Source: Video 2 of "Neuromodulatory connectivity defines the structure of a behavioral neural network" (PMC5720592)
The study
The authors target neurons that make or respond to the hormones ETH, CCAP and Bursicon, switch them on or off, and examine pupal ecdysis, the movements made as the pupa sheds its old cuticle. Ecdysis is scored as three phases by the main abdominal movement: I, abdomen tip lifted, with rolling contractions of the lateral body wall; II, side-to-side swinging; III, stretch-compressions.

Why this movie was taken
It is a neuron-activation test. One animal inside its puparium (pupal case) is filmed with a camcorder on a stereomicroscope; by the general method the view is ventral and the case is coated with oil and water to make it clearer. There is no fluorescent marker. Genotype, as printed: ETHR-A-p65AD, CCAP-Gal4DBD > UAS-dTrpA1, which puts a heat-activated channel in neurons expressing both ETHRA and CCAP. The animal is kept at 18°C, warmed to 29°C for 1 min just after Phase I starts, then returned to 18°C. Printed labels give temperature and the authors' phase call. Playback 20X; no clock or scale bar visible in the frames supplied.

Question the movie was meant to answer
Does briefly activating these neurons change the pupa's movements, and if so, how and when?

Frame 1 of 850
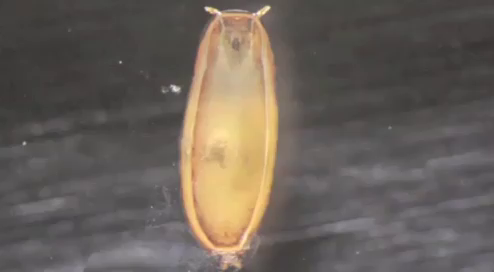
This is a fly in its last moments as a prepupa, lying inside the puparium, the hardened larval skin. Inside that case it must shed its inner cuticle, evert its head and extend its wings and legs. From other work, Inka cells on the tracheae start the sequence by releasing ETH into the blood. ETH acts on central neurons carrying its receptor, including ETHRA-bearing CCAP neurons, some of which also make Bursicon. These neurons are thought to switch the motor circuits from Phase I's rolling contractions to Phase II's swinging, the movement that drives head eversion.

Here the split Gal4 puts TrpA1 only where both ETHRA and CCAP are expressed. The channel should stay largely closed at 18°C and depolarize those neurons at 29°C, so a brief pulse asks whether their firing is enough to bring on the switch early.

The head has not everted: the dark larval mouthparts still sit at the front, tracheal trunks run back from the anterior spiracles, and a pale, clear zone separates them from the opaque body, which fills the rear of the case. The dark mid-body patch is perhaps gut or the gas bubble. One frame cannot show movement, and no temperature or phase label is printed yet.

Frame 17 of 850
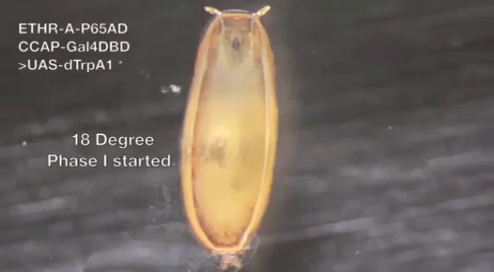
The authors now score this animal as in Phase I at 18°C, so ETH has presumably already been released and the ecdysis motor program is running on the animal's own signal. TrpA1 should be mostly closed, making this the untreated baseline: any ETHRA/CCAP neuron activity now would come from natural hormone input, not from heat.

Little visible has changed. The mouthparts, tracheal trunks and front edge of the opaque body hold their places, so the head has not everted and the body has not swung. The faint shadow beside the mid-body dark patch varies slightly in shape and contrast. Contractions of the body wall could be shifting the contents beneath it, but the change is too small to show a rolling wave, and the Phase I call rests on the printed label. In normal animals Phase I lasts many minutes, so this short stretch samples only its opening.

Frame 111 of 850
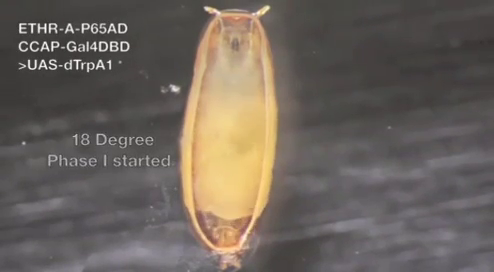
The prepupa has pulled its abdomen away from the rear of the puparium, the clearest sign so far that Phase I is running. The dark mid-body patch fades first and is almost gone before the rear changes much. A small gap then opens on one side of the abdomen tip, partly closes again, and later a sliver of space shows briefly along the other flank. Late in the interval the tip draws forward abruptly, leaving a clear pocket with a curved front edge. The passing gaps fit small Phase I contractions on each side, though they are too slight to show a rolling wave.

This order favors the gas bubble over gut for the patch. In normal animals the first phase expels the abdominal bubble into the puparium, where gas is moved first backward and later forward [PMC8331185]. Abdominal muscle contraction probably lifts the tip as gas fills the space, though gas transfer itself is not visible.

The mouthparts stay put, so the head has not everted, and no swinging is evident. The printed label still gives 18°C but is already fading as the tip lifts. Natural hormone signaling, not TrpA1, probably drove this step, although the moment warming began is not marked.

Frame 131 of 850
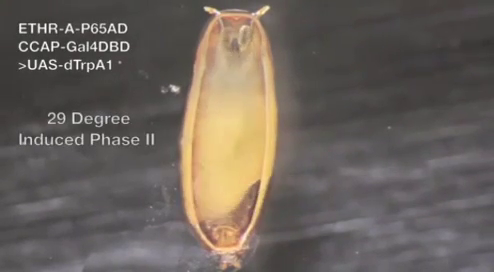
The abdomen has switched from lifting its tip to swinging it from side to side, the signature of Phase II, just as the printed label changes to 29°C. At first the tip draws slightly further forward and the gap behind it stays roughly even. Once the warm label appears, the tip leans to one side, passes back through the midline, then sweeps to the other side, opening a deep pocket along the opposite flank.

Heat has probably opened TrpA1 and fired the ETHRA/CCAP neurons, whose released peptides, perhaps CCAP and Bursicon, would push the motor circuits out of Phase I. Because Phase I had only just begun and normally lasts many minutes, this fits an induced switch, though heat alone is not ruled out without a control.

At the front, a bright curved loop appears beside the mouthparts as swinging begins, possibly a tracheal trunk buckled by the moving body or newly arrived gas. The mouthparts have barely moved, so the head has not everted.

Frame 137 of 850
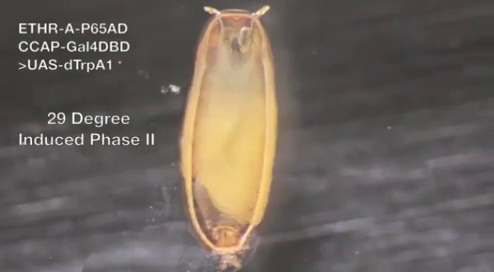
The abdomen has reversed its swing, confirming that Phase II has a repeating side-to-side rhythm and is not a single lurch. The tip first stays pressed against one flank, then passes through the midline, where it reaches furthest back between two smaller pockets. It then crosses quickly to the other flank, leaving a deep pocket on the side it vacated.

This hold followed by a rapid crossing suggests that left and right abdominal muscles contract in turn. Central motor circuits probably produce that alternation, while the heated ETHRA/CCAP neurons most likely act as its switch, releasing peptides that select swinging over Phase I's tip-lifting. The movie does not show neuron firing directly.

The mouthparts have not been displaced, so the head remains uneverted. The bright anterior loop persists through the reversal, which weakens the idea that it is a brief buckle tied to one swing direction, though a lasting tracheal kink or gas remains possible.

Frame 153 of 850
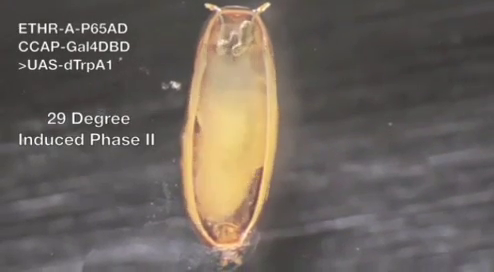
The abdomen is now swinging fast, crossing fully from one flank to the other three times, and Phase II is probably also pushing gas forward. Each time the tip leaves a flank, a deep pocket opens there, and the same flank is vacated again about 10-12 frames later. Motor output therefore alternates strictly between left and right while the label reads 29°C. Warmth itself probably helps set this quick pace. The tip stays close to the rear of the case.

Small dark pockets also open along both flanks, well ahead of the rear space. They change size and position as the body bends, which fits gas squeezed forward between body and case. In normal animals, gas displaced forward as the body moves back makes room for the head.

At the front, the single loop is joined late in the interval by several bright, rounded outlines. This growth fits gas bubbles collecting there and makes a buckled trachea less likely, though crumpling tracheal lining remains possible. The dark mouthparts hold until late, then are partly hidden among the loops. The pale zone extends slightly farther back, but no everted head is visible.

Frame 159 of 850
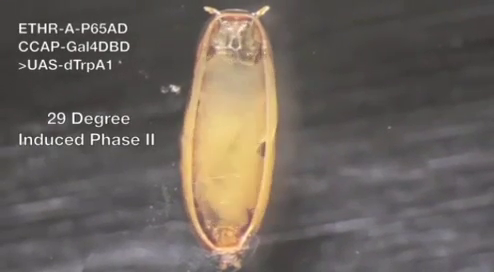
The prepupa is now moving gas from behind its abdomen to the front of the puparium, clearing the space its head will need. The long pocket on one flank first lengthens forward while narrowing, as the abdomen tip returns to the midline. Most of it then closes, leaving a small isolated pocket at mid-body, while the tip leans toward that flank and a modest gap opens on the other side. The pocket on the opposite flank slides forward and thins to a sliver.

As these flank pockets shrink, the clear space at the front abruptly widens to span the case, with a curved rear edge against the body. This strengthens the gas-transfer reading, although some bright strands there could still be tracheal lining. Alternating abdominal contractions probably squeeze gas forward as the body settles backward. Fine transverse lines on the abdomen may be folds in loosened cuticle.

The label still reads 29°C, induced Phase II. The tip of the mouthparts keeps its original seat, now framed by a bright outline as gas surrounds it, so the head has not everted.

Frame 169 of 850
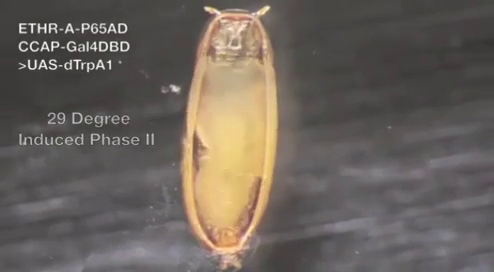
The abdomen is swinging again, and each swing appears to pinch off a gas pocket and push it forward. The isolated mid-body pocket and the sliver on the opposite flank vanish first, while the rear gap remains. The tip then crosses toward that gap and closes it. A larger pocket appears farther forward on the same flank, and a new space opens behind on the other flank. This mirrors the earlier arrangement, as expected if left and right body-wall muscles contract in turn with a bend that travels forward. After the quick crossing the posture is largely held, while the forward pocket shortens and edges ahead.

The new pockets show that gas transfer is not finished, so the space behind and beside the abdomen had only briefly shrunk. The clear anterior space persists, its rear edge straighter and crossed by fine folds, possibly loosened cuticle. No everted head is visible. The 29°C label is fading but not yet replaced, so whether swinging outlasts the heat remains untested.

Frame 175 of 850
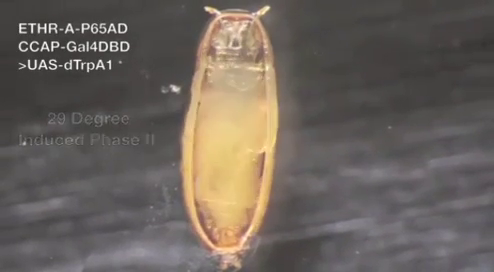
The abdomen completes another swing, and its bend runs forward along both flanks, half a cycle apart. The pocket on the leading flank first slides ahead, then quickly flattens to a sliver and dwindles to a dot near the pale front region. On the opposite flank, the rear gap lengthens forward to a bright fold at mid-body, then narrows and closes from behind, leaving a small isolated pocket. The tip returns to the midline with modest gaps on both sides.

Closure from behind supports a body-wall contraction sweeping forward and squeezing gas ahead of it. In normal animals, Phase II swings are such forward-moving waves, alternating left and right, so the heat-induced movement resembles the natural program.

As the leading pocket empties, bright transverse lines and a curved outline appear just behind the clear anterior space. These could be newly arrived gas or folds in loosened cuticle. No everted head is visible. The 29°C label is nearly gone, with no replacement yet.

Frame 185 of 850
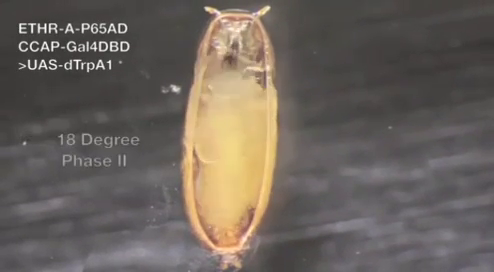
The head begins to evert, and the larval mouthparts are cast out of the body. The front of the body first sits behind the clear space while the mouthpart tip keeps its seat. Dark streaks then trail back from that tip, and abruptly the rest of the larval mouth skeleton stands out, dark and exposed, between tip and body. Translucent tissue, probably the new head, appears beside it. In the untreated sequence filmed in the same study, sudden exposure of the mouth skeleton likewise marks head eversion.

Another forward-moving bend accompanies the event. The pocket on the leading flank grows, slides ahead and vanishes, while one on the other flank advances to mid-body behind a bright fold and then pauses. From other work, each swing squeezes blood forward and raises the pressure that pushes the head out [PMC8331185].

A dark gap opens beside one shoulder, so the new head does not yet fill the front of the case. The label changes to 18°C, still scored Phase II, just as the mouthparts emerge. Eversion thus comes about 60 frames after swinging began, and this one crossing only hints that swinging outlasts the heat.

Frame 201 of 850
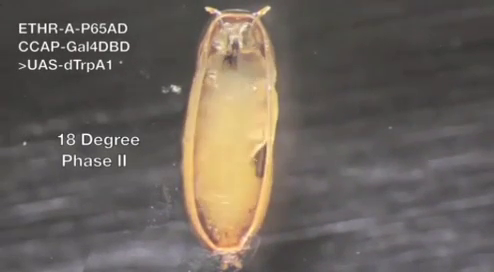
The newly everting head fills and rounds out while the abdomen completes another alternating swing. Translucent tissue spreads along both sides of the cast mouthparts, its front edge arches across to the case wall, and the shoulder gap closes. Abdominal contractions are probably pushing blood into the head, the pressure that everts it in normal animals. The dark mouthparts themselves stay where they were dropped.

Behind, the pocket on the leading flank first enlarges and moves forward, then shrinks and disappears. As it shrinks, the rear gap on the opposite flank lengthens to mid-body, and then closes from behind, leaving an isolated pocket. This is the same half-cycle-offset, forward-moving wave as before, now under the full 18°C label, so the Phase II rhythm does outlast the labelled heat.

If TrpA1 has closed, previously released peptides or a self-sustaining central circuit probably maintain the rhythm. Delayed cooling and continuing natural ETH signaling remain alternatives. At mid-change, a bright crease spans the abdomen between the two pockets. It could be loosened cuticle buckled by the bend, or the rear edge of the wings and legs lying over the abdomen.

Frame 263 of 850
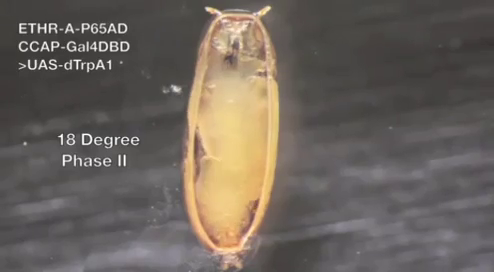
The pupa, its head now out, keeps cycling through Phase II at 18°C, and the rhythm has outlasted the heat label for at least as long as that label was shown. This weakens slow cooling as the explanation. Released peptides still acting, a self-sustaining motor circuit, or the animal's own ETH signaling taking over remain possible.

The abdomen completes about one and a half cycles. The mid-body pocket on one flank disappears as a gap opens at the shoulder on the same side. The opposite flank's pocket advances next, and a new rear gap lengthens behind the first, restoring the starting posture. The sequence then repeats after a longer hold. A flank now takes some 25 frames to be drawn in again, against roughly 10-14 under the heat. Cooling could slow motor output, but in normal animals swings also slow once the head has everted [PMC8331185].

The shoulder gap, at the neck just behind the new head, opens and shrinks with each cycle. It therefore probably marks the wave reaching the front. The head is partly uncovered and pressed forward again with each wave, and the cast mouthparts stay in place, so eversion is not undone.

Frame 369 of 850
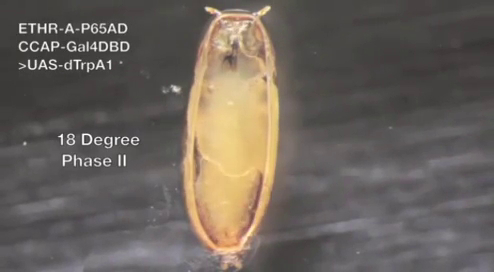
The animal remains in Phase II with its head everted, now nearly four times as long after the heat label ended as that label was shown. Brief residual warmth is increasingly unlikely to be the driver; lingering peptides, a self-sustaining circuit or natural ETH signaling remain possible.

The swings have become slow and, for most of this interval, one-sided. One flank stays drawn in at mid-body, with its pocket deepening twice. The opposite rear gap nearly disappears and stays almost closed until late, when it reopens abruptly as a long pocket reaching toward mid-body. One side's motor output therefore seems to be held or repeated before the other side's wave begins, instead of strict alternation.

A bright curved edge crosses the abdomen at nearly the same level each time and finally joins both pockets, with an arc on one flank and a lobe near the midline. Its shape suggests the rear edge of a wing and the legs, which extend over the abdomen after head eversion, though a cuticle fold remains possible.

The domed head front holds its level around the cast mouthparts. In normal animals the head everts within minutes of the first swings [PMC4581697], so the early part of this induced program resembles the natural one.

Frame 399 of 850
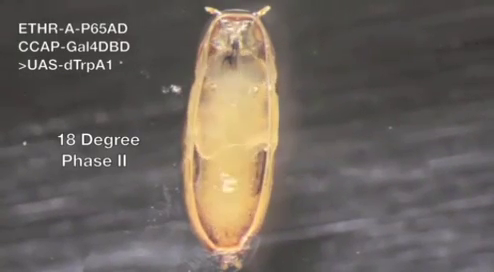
The abdomen breaks briefly from left-right alternation: after one slow asymmetric bend, both flanks draw in together. First the mid-body pocket on one flank enlarges and moves forward while the opposite rear gap closes, then this posture is held. Abruptly, that pocket narrows and a matching one opens at mid-body on the other flank, with the curved edge of the probable wings and legs now spanning nearly level between them. The second flank can therefore still contract strongly after its long quiet stretch.

The everted head rounds forward against the case and around the cast mouthparts as the abdomen narrows. Bilateral muscle contraction is probably raising blood pressure and driving fluid into the head and appendages.

The authors still score Phase II at 18°C. In normal animals, swings that follow head eversion are joined by a contraction on the other side, the brace [PMC8331185]. A brace would give this two-sided posture without leaving Phase II, but an early stretch-compression or a moment between swings is possible, and one example cannot tell. The bright midline patch on the abdomen is perhaps glare from bulging cuticle, not a gas bubble.

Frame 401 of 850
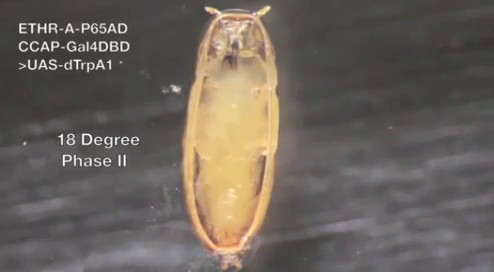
The abdomen does not hold its two-sided squeeze. Over this very short interval one flank draws in farther back, so the mid-body pocket there gains a rear gap running toward the tip, while the opposite pocket narrows slightly. This resembles the start of another forward-travelling bend, with a rear gap on one flank and an advanced pocket on the other. It favors a swing with its opposite-side brace, or a moment between swings, over an early stretch-compression, though both flanks are still partly drawn in, and two frames cannot settle it.

The curved edge across mid-body flattens and breaks up as the bright midline patch splits into several short transverse highlights spaced along the abdomen. That supports glare rather than a gas bubble, and suggests the smooth bulge is now ridged, probably by segmental muscles contracting or loose cuticle folding.

Small dark gaps sharpen at the shoulders, just behind the everted head, so the front has stopped filling the case fully. Any pressure rise was probably brief, and the head keeps its place around the cast mouthparts.

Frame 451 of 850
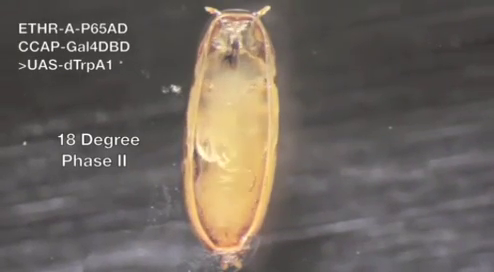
The abdomen returns to left-right alternation, so the two-sided squeeze belonged to the swinging rhythm and did not start stretch-compressions. The mid-body pocket on one flank closes first, leaving its rear gap, while the opposite pocket shuts from behind until only a small remnant stays at mid-body. After a slow pause, the first flank draws in again and a pocket reopens at mid-body as the opposite remnant disappears. This is the familiar forward-travelling wave, half a cycle apart on the two sides, still running long after the labelled heat.

A bright, curled flap now rises beside the reopened pocket and grows toward the midline, at the level where the curved edge lay before. It is most likely the tip of the wing on that side, bent inward as the flank contracts. In the untreated sequence filmed in the same study, similar flaps curl inward beside a drawn-in flank. Crumpled old cuticle remains possible.

A gap at one shoulder opens and closes again as a wave reaches the neck. The everted head and the cast mouthparts keep their positions, so the later swings now act on the appendages and the old linings rather than on the head.

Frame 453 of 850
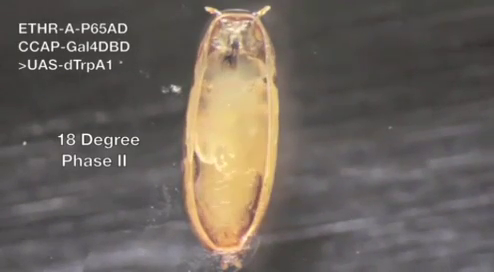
The abdomen launches the next bend on the opposite flank while the first flank is still drawn in, so the two body walls are again about half a cycle apart. Almost at once, the opposite flank pulls away from the case from near the tip to just behind mid-body, opening a long pocket. The mid-body pocket on the first flank changes little. Such an abrupt onset after slow changes suggests a burst of motor output recruiting several abdominal segments nearly together, though a fast rear-to-front spread could be missed at this sampling.

The curled flap, probably the wing tip, stays but becomes more broken, and fine creases now cross to the front end of the new pocket. The wing and the tissue beside it are probably folding as both sides shorten.

A gap also appears at the shoulder, behind the everted head, on the newly drawn-in flank, fitting that side's previous wave reaching the front as its next begins. The head itself does not move.

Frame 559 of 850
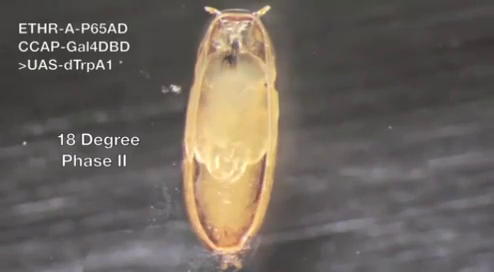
The abdomen now squeezes both flanks together more than once, with left-right bends in between, so alternation is no longer the only pattern. The mid-body pocket on one flank first edges forward while the opposite rear gap shrinks toward the tip. Both flanks then draw in, opening matched mid-body pockets. One closes first and the other dwindles, before both reopen. Because the two sides still start and end at different times, a slow swing with the opposite side bracing explains this well; such braces normally accompany swings after head eversion [PMC8331185]. A drift toward stretch-compression is possible, but the authors still score Phase II.

With each squeeze, a scalloped border appears across mid-body, with an arc on each side and rounded lobes and strands at the midline. The symmetry identifies it with fair confidence as the wing edges and the leg tips lying over the abdomen, not crumpled cuticle. They lie exposed on the surface, as expected of a pupa whose appendages have everted and extended.

In the latest squeeze, the everted head rounds forward beside the cast mouthparts, consistent with raised blood pressure.

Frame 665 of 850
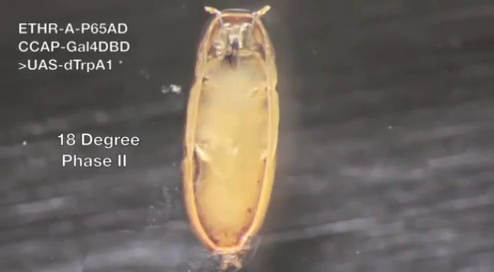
The abdomen still alternates in Phase II at 18°C, with two-sided squeezes arising where the left and right waves overlap. From the matched squeeze, one flank keeps its mid-body pocket while the other shows only a rear gap. That gap closes as the first pocket moves forward, and both flanks draw in. Next the second flank holds a mid-body pocket while the first shows only a rear gap, and finally the first flank's pocket returns as the second's dwindles. This orderly exchange favors slow swings with an opposite-side brace over a drift toward stretch-compression. A shoulder gap opens behind the head after each flank's pocket closes, fitting the wave's arrival at the neck.

The scalloped border keeps its shape, its side arc clearest on whichever flank is drawn in. The latest bright curl at one flank is probably a wing tip bent inward, not crumpled cuticle.

The leg strands stand out in the new squeeze and reach slightly farther back than at the earlier one, but contraction also moves them, so lasting extension is not established here. The head front rounds forward and settles back around the cast mouthparts.

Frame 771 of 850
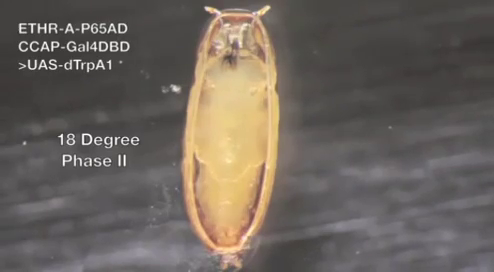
The abdomen alternates once more, then draws both flanks in together for what looks like its longest stretch yet, so left and right motor output is no longer simply half a cycle apart. A two-sided squeeze comes first and throws the leg strands at the midline into bright relief. One flank's mid-body pocket then shrinks and regrows forward while the opposite flank shows only a rear gap. From there both flanks stay narrowed, with matched pockets, to the end.

A slow swing with a prolonged brace on the other side could hold this posture for some 50 frames. Circuit drift toward stretch-compression, or tonic contraction as the rhythm tires, is also possible. The authors still score Phase II at 18°C, and two-sided postures also occur late in Phase II in the untreated sequence filmed in the same study.

The leg tips reach clearly farther back in the first squeeze than in earlier ones, while the wing edges move little. The legs are therefore probably still extending, although the tips draw forward again as the squeeze eases. The everted head rounds forward around the cast mouthparts, consistent with raised blood pressure.

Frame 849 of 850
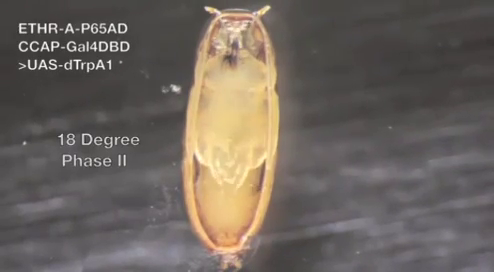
The abdomen relaxes one flank while holding the other, then draws both in again, so the tonic contraction I suggested looks wrong. The rear of the body first refills the case, and one flank's pocket shrinks to almost nothing while the opposite flank stays drawn in beside a curled wing tip. Both flanks then narrow together, hold, and begin the same exchange again. Left-right asymmetry thus persists beneath the symmetry, which fits slow swings with braces and the authors' continuing Phase II score, though some stretch-compression character cannot be excluded.

Twice, converging leg strands stand out at the midline between the two wing arcs; after the first time they flatten again. In the first of these squeezes the leg tips reach farther back than in any earlier one, and in the last slightly less. Pressure from body shortening probably lifts and fills the legs, adding a modest gain in length to a position that varies with each contraction.

As the movie ends, the everted head forms a rounded front around the cast mouthparts. Brief heating was thus followed quickly by swinging that everted the head and long outlasted the heat, probably through released peptides, a self-sustaining circuit or natural ETH. Separating activation from heat itself needs a heated control without TrpA1.

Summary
ETH starts pupal ecdysis by acting on central neurons, including the ETHRA-bearing CCAP neurons that carry TrpA1 here. Their peptides are thought to select swinging over Phase I movements. No clock is visible, so times are frame numbers; the 29°C label, fades included, spans about 55 frames.

At 18°C the animal lost its mid-body dark patch, probably gas, and lifted its abdomen off the rear of the case (frames 17-111). Swinging began at about 125, as the 29°C label faded in. Fast forward-moving bends, alternating between the flanks, appeared to push gas forward, and the front of the case cleared abruptly at 157-159. The larval mouth skeleton was cast out at 179-185, as the 18°C label was returning, and the everted head rounded out by about 200. Swinging then slowed: one flank was drawn in every 10-14 frames during heating, about every 25 just after, and roughly every 100 later. From 395 on, two-sided squeezes mixed in, showing wing edges and leg tips over the abdomen. The leg tips lay farther back at 799 than at 507, a modest extension.

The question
Yes, in this animal. Tip-lifting gave way to side-to-side swinging as the heat label appeared (by 125-131), and the swings everted the head about 60 frames later. In the untreated sequence filmed in the same study, Phase I is labelled for about 750 frames, against roughly 100 here, and eversion follows the first swing by about 45 frames. This supports an early, heat-induced switch into a largely effective Phase II that needs only a brief trigger.

The movie does not show that these neurons caused it. It has one animal, no heated control without TrpA1 and no unheated sibling, and it records no neuron firing. Activating all CCAP neurons by another channel also brought on swinging and head eversion [PMC4581697]. Later stages of ecdysis are not shown.

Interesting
1. Swinging lasted to the end, more than ten times the labelled heat and similar to the untreated Phase II. In animals activated before their natural sequence, induced contractions lasted only 1-3 min after the stimulus ended [PMC4581697]. Here Phase I had begun, so natural ETH may have sustained the switch; lingering peptides or a self-sustaining circuit remain possible. Varying when the pulse falls relative to ETH release would separate these.

2. Two-sided squeezes joined the alternating bends (399, 509, 559, 605, 679, 719-849). Normal swings slow after head eversion and gain an opposite-side contraction, the brace [PMC8331185], and two-sided postures also occur in the untreated Phase II. I favor braces over drift toward stretch-compression. Muscle calcium imaging in heated animals would test this.

3. In the untreated animal the front of the case cleared well before swinging; here it cleared during the swings (127-165). The induced bends may therefore have done work that Phase I normally completes first. Fast swinging in the warmth could have helped. Shorter or cooler pulses, with shed tracheae checked afterward, would show whether skipping most of Phase I has a cost.

